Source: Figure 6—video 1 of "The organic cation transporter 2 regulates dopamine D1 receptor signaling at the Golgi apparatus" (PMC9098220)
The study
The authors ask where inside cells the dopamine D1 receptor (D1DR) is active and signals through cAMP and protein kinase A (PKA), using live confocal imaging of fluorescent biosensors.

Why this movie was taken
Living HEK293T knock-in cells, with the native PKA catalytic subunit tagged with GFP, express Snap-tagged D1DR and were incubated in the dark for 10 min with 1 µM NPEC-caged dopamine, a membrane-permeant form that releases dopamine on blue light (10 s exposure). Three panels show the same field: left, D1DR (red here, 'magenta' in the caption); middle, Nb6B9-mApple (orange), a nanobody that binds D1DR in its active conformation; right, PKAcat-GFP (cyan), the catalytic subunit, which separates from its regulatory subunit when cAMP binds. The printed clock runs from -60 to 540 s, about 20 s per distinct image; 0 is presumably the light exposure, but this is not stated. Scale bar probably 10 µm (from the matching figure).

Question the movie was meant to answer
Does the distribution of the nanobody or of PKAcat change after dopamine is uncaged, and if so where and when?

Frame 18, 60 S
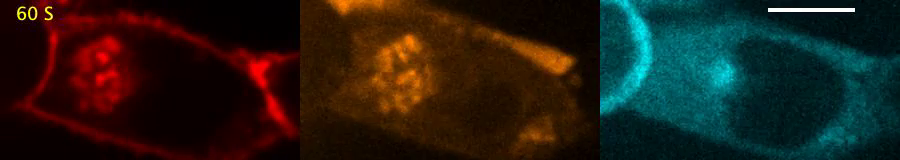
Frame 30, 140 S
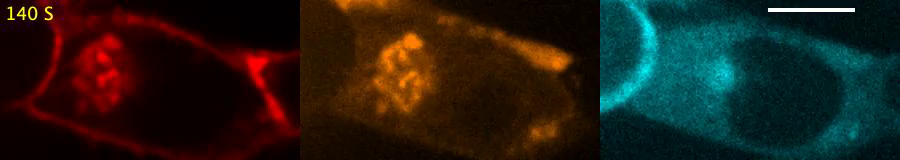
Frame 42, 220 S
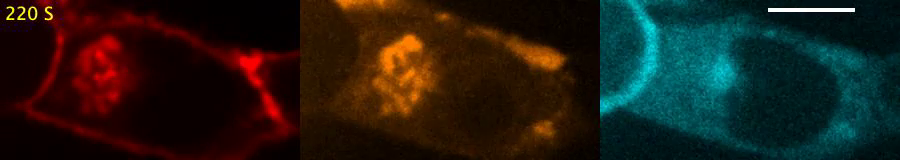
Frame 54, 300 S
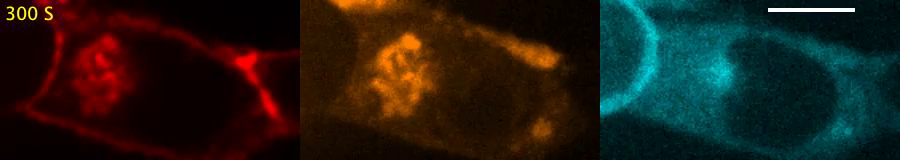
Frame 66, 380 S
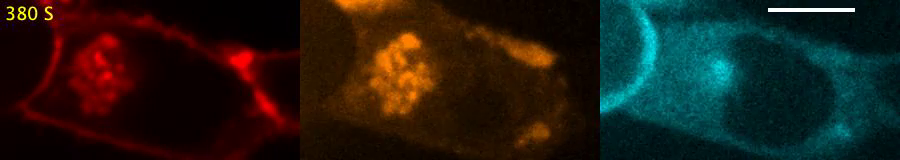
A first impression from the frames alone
Dense surface D1DR recruits almost no Nb6B9 although some free nanobody seems to remain in the cytosol. The frames show Nb6B9 packing onto the internal ribbons while the D1DR-dense contact and most of the surface gain no rim. The notes blame limited nanobody. The cytosol, however, still looks brighter than the cell-free background to the end, so the nanobody may not be exhausted. If that residue can bind, surface D1DR may be in a different state: occupied by Gs, phosphorylated or arrestin-bound, or exposed to less dopamine because agonist freed outside dilutes into the medium while agonist freed inside is trapped. The last idea would mean that uncaging favours the internal pool by chemistry rather than receptor biology.

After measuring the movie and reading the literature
Surface dopamine receptors gain only a faint sensor rim
In one cell, after dopamine is released by light, the sensor for active receptors piles up inside the cell but forms only a faint rim at the surface, several-fold less per labelled receptor, for a reason this movie cannot settle.

What cannot be settled comes first. No recording adds bath dopamine after uncaging or uses an impermeant caged agonist, so the cause of the surface-Golgi difference is untested. The uncaging result is one cell in one movie.

In that cell the active-receptor nanobody fills the Golgi-like ribbons for minutes. The surface looks almost bare, including its D1DR-dense contact. It is not fully bare: along three separate thirds of the free edge the fitted rim is positive in 22 of 22 images each, above the pre-light scatter. The dense contact is weaker still. Per unit of labelled D1DR the Golgi carries about 8 times more nanobody than the free edge, 7-15 times across assumed display gammas. The surface value appears with the first images and stays flat while the Golgi climbs.

Does free nanobody remain? Some signal does, but the background choice gives 18-60%, and its ability to bind is unknown. Relative to the remaining free signal the rim is about 0.2, so low free nanobody explains some of the faintness. It should not explain the gap, because a shared mobile pool should load equally active receptors equally (inference). Weak labelling of Golgi D1DR could enlarge the gap and is not excluded.

The other movies narrow my first reading. Bath dopamine produced a surface rim in 4 of 4, at ten times the nominal caged dose. With permeant SKF81297 I first judged the surface bare in two movies. Ridge fits went against that: in HEK293 a rim grows slowly to 0.37 of the free signal, and in the imipramine-treated HeLa cell the rim present under dopamine largely persists after SKF. What survives is an early lead of the Golgi in the HEK293 SKF movie, when the surface is only 0.03-0.11. That shows a Golgi lead does not need uncaging, and counts against a purely chemical account.

I still favour unequal agonist exposure with limited nanobody (about 0.5): dopamine freed inside stays, dopamine freed outside dilutes. A different surface receptor state falls to about 0.15, measurement bias to about 0.2.

Figure 6b of the paper shows the faint surface, but text and plots treat only the Golgi. Location-dependent nanobody and mini-G recruitment is known for the delta opioid receptor. What is left as new is a number from one cell, of modest interest. Bath dopamine at the end of such a recording would decide.

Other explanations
1. Depletion as sole cause (about 0.05). A shared mobile pool should load equally active receptors equally (inference), yet they differ about 8-fold. Depletion probably does dim the rim in absolute terms.
2. Surface receptor in a state Nb6B9 reads poorly (about 0.15). For: early Golgi lead with SKF in Fig 1-video 4; in Fig 2-video 1 the Golgi jumps 0.54 to 2.05 of cytosol after SKF while the outline-band profile shows no new rim. Against, and stronger: ridge fits show surface binding in both. In Fig 1-video 4 rim/free rises to 0.18 by frame 61 and 0.37 by frame 181. In Fig 2-video 1 left-edge c is 0.25-0.40 just before SKF and 0.16-0.31 after, so the rim persists (right-edge fits partly degenerate). The outline-band rim there had already faded under dopamine before SKF (1.16 at frame 23, 0.88 at frame 81), so SKF did not remove it.
3. Measurement bias (about 0.2). Methods call the Snap dye labelling 'surface' labelling: under-labelled Golgi D1DR would inflate the ratio. The contact may include a neighbour's membrane without nanobody. Display scaling is unknown. Not testable here.
4. Focus, drift, bleaching (under 0.05): surface D1DR dims 87 to 63, but fits use D1DR at each time and pre-light nulls are small.
Remainder: unlisted causes.

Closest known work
PMC9098220 (source, opened): same cell; Golgi side reported, no surface/Golgi comparison after uncaging.
PMC8208814 (opened, passages): delta opioid receptor; permeant SNC80 recruits Nb39 to both Golgi and surface but miniGsi and arrestin only to the surface; confocal surface Nb39 rose slightly and not significantly with SNC80, significantly with DPDPE. Same: a nanobody sensor responds differently by location. Differs: opioid receptor, no uncaging.
PMC6726460 and PMC5949987: abstracts only.
Left as new: only the per-receptor number for the surface after uncaging, in one cell.

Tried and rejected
My first draft said SKF leaves the surface without a rim. That rested on outline-band profiles; ridge fits contradicted it and it is withdrawn. Upper-edge fits: unstable next to a bright process. Two automatic outline runs crashed or stopped early. Nuclear signal as an absolute free-nanobody measure: depends on background. In Fig 2-video 1 right-edge fits gave near-zero or negative f and are not relied on. c values are not comparable between movies because display scales differ.

